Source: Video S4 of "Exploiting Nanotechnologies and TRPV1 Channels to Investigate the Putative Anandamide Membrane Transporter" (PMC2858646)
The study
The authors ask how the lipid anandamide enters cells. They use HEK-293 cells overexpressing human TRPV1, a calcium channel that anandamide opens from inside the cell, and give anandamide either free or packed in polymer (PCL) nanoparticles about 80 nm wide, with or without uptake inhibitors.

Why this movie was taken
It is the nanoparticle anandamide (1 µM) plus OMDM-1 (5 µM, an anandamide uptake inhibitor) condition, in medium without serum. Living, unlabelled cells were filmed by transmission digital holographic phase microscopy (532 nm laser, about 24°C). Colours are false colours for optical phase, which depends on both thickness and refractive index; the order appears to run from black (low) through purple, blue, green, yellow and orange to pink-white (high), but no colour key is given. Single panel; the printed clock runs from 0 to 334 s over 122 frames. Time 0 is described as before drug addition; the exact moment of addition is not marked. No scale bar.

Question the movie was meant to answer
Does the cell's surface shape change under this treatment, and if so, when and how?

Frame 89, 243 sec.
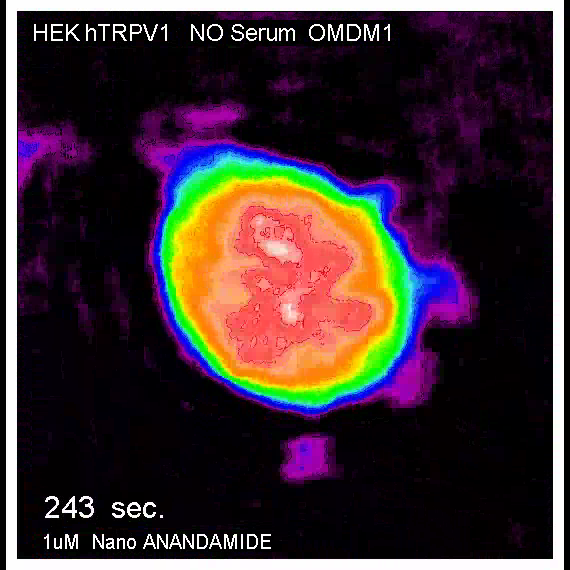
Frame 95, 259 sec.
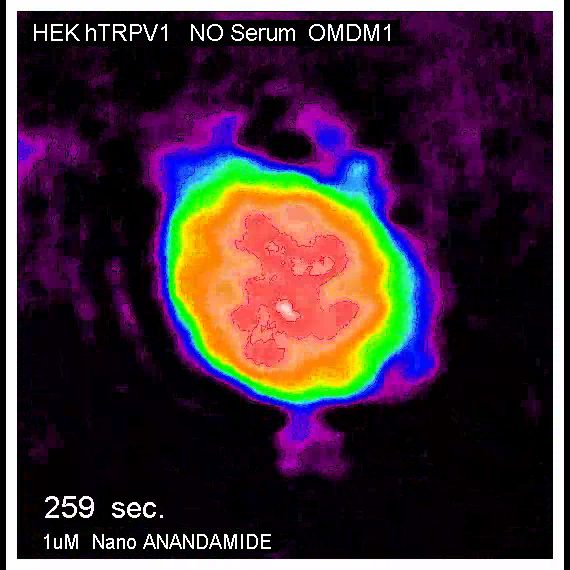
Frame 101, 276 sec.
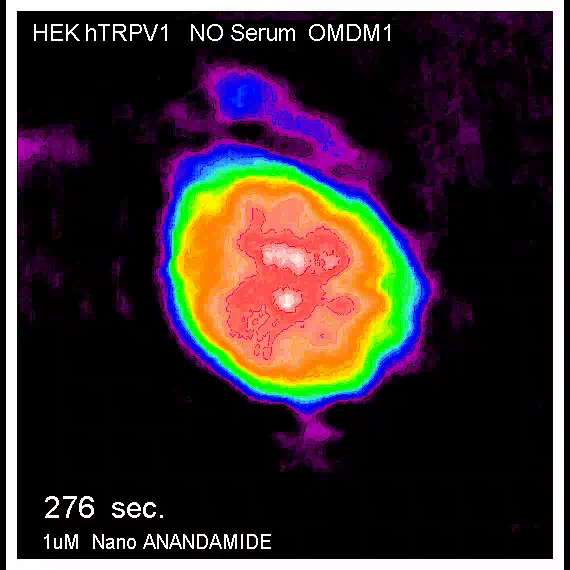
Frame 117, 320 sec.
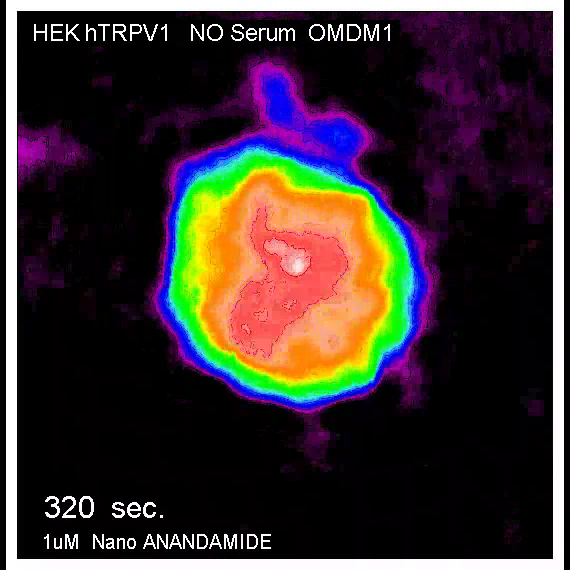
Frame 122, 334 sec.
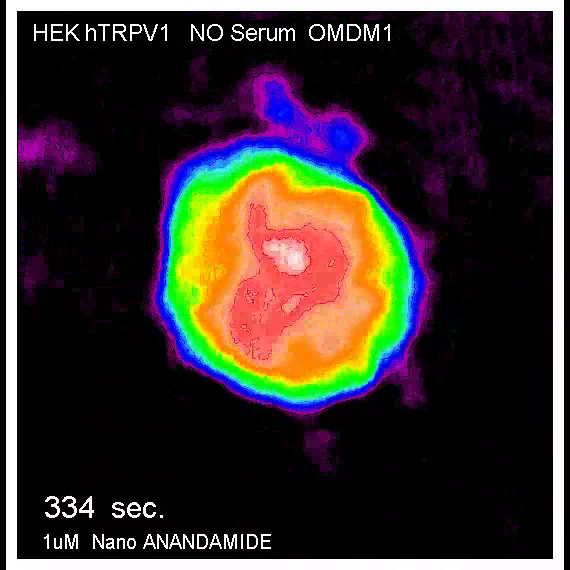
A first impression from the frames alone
The body shrinks in area without a lasting gain in central phase, so measured dry mass may be falling. A cell that only rounds up should get taller, with higher central phase. Here the footprint falls by about a fifth near 300 s, yet the highest-phase area and plateau are smaller at 295 s than at 227 s in similarly dark medium, most clearly on the neighbour-facing side. Water loss alone should roughly conserve integrated optical phase, which tracks dry mass. The combined loss therefore raises the possibility of mass leaving the body through leak, shedding or transfer into thin processes. The protrusions seen look too thin to account for it by eye, but that is a guess.

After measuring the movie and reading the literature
Cell shrinks; mass loss cannot be read
After its membrane begins to bulge, this one cell's outline really shrinks by about 17%, but its failure to brighten in the centre cannot be taken as loss of mass, because the false-colour scale changes from frame to frame and the brightest spot is always shown near the top of it.

The test that would settle this, integrating raw phase, cannot be run: only coloured movies exist, without a key. What follows concerns one cell.

The cell does shrink. Its outline begins to draw in near 233 s, loses 8% of its area in one frame interval at 241-243 s as protrusions burst out, and settles 17% smaller. Contraction is even, 0.78-0.82 in eight of eight directions.

The centre shows no lasting gain in colour: orange, red and white areas end at 0.82, 0.75 and 0.52 of their earlier size. But red first rises at contraction, as rounding up would predict, and it had ranged from 9,041 to 16,076 px before anything happened; the 295 s frame is the lowest late one. Red loss is greatest to the southeast, not beside the neighbour, though orange loss is strong to the west.

Does dry mass fall? That needs one colour to mean one phase throughout. It does not. If only the baseline wandered, colour levels would change in a single pattern. In 72 pre-event frame pairs there are two, both repeated in independent halves of the cell (r 0.90 and 0.79). The brightest pixels stay near the top of the table in 121 of 121 valid frames, and a failed frame, a ramp across the whole field, fits the table almost without saturation. Fitting each frame to its own range is the likely cause; that is inferred.

Some measurements go against it. Before the event the top partly follows the plateau (r 0.40), in S1 it sags to 15.15, some frame pairs shift uniformly, and S1's core does brighten after contraction. Focus or tilt could produce the second pattern.

Under per-frame fitting, a cell that contracts by a sixth and thickens in proportion would look like this one: mean index almost unchanged (0.99), summed index down 16-18%. If instead the scale were comparable, 9-16% of displayed phase would be missing, and visible protrusions, gaining about 9 thousand units against a body loss of about 99 thousand, would not account for it.

The combination repeats in 0 of 3 other movies.

The paper reports bulging and unexplained 'intracellular light-phase variations', and plots only onset times. The nearest calibrated study finds that water leaving cells raises phase without a significant change in integrated phase. Seen: contraction and shifting colours. Untested: mass loss, leak, shedding, and any mechanism.

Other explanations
1. True loss of optical phase from the body (leak, shedding, transfer into thin or out-of-field processes), about 18%. For: the summed index including visible protrusions falls 9-16% depending on correction. Material outside the body rises only from 22 to 31 thousand units against a body loss of about 99 thousand. Against: gain is not constant; material below black is invisible; pre-event totals span 588-678 thousand without comparable cell change. Untested: no dye or cytosolic reporter.
2. Baseline, tilt or focus change as the main cause of the lower colours, about 12%. For: pre-event area and sum track the neighbour's brightness (r 0.89 and 0.80), and neighbour adjustment brings red to 0.92 and total to 0.91. Against: area stays at 0.87, and offset alone is rejected.
3. Redistribution or dilution (moving nucleus or nucleoli, water uptake), about 5%. For: red reorganises toward SW; calibrated studies link water entry to lower phase. Against: the footprint shrinks, and dilution should not itself alter integrated phase.

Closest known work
PMC7259668 (opened in passages) is nearest in principle: calibrated quantitative phase; water efflux raises optical path difference while integrated optical volume shows no significant change. It differs in cells and stimulus.
PMC3269420 (opened in passages): holographic phase of neurons under glutamate; irreversible falls attributed to swelling and dilution, with blebs and loss of phase at lysis. Differs: calibrated, swelling rather than shrinkage.
PMC6345885 (opened in passages): calcium-triggered membrane expansion through TMEM16F, ectosome shedding in Jurkat cells, expansion also in HEK-293; no phase.
PMC3918691 (opened in passages): ionomycin-driven, potassium-dependent microparticle release in lymphoma cells; no phase.
PMC5996173 (opened in passages): capsaicin-TRPV1 death with loss of membrane integrity, cites bleb formation; no phase.
PMC2858646 (source, opened): bulging, no body-area or mass measure.
A search for anandamide, TRPV1 and holographic dry mass listed no closer paper than the source. What is left as new is only the measured 17% footprint loss in one cell; mass loss is not established.

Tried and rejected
Random monotone colour spacings (150 for the body): the fall persists, so spacing alone does not explain it. A splice at frames 88-89: the largest jumps are the failed frame 11 and mostly background flickers, and 88-89 is only the 14th largest; the clock continues 241 to 243 s. No splice shown, none excluded. Gain from fixed texture at upper right: slopes scatter 0.13-1.25 with clipping at black, unusable. Linearising with frame 11 covers only indices about 4-13.5. Background adjustment leaves the fall; neighbour adjustment roughly halves it, but the neighbour may have changed. Strict pinning to each frame's maximum: not upheld perfectly.

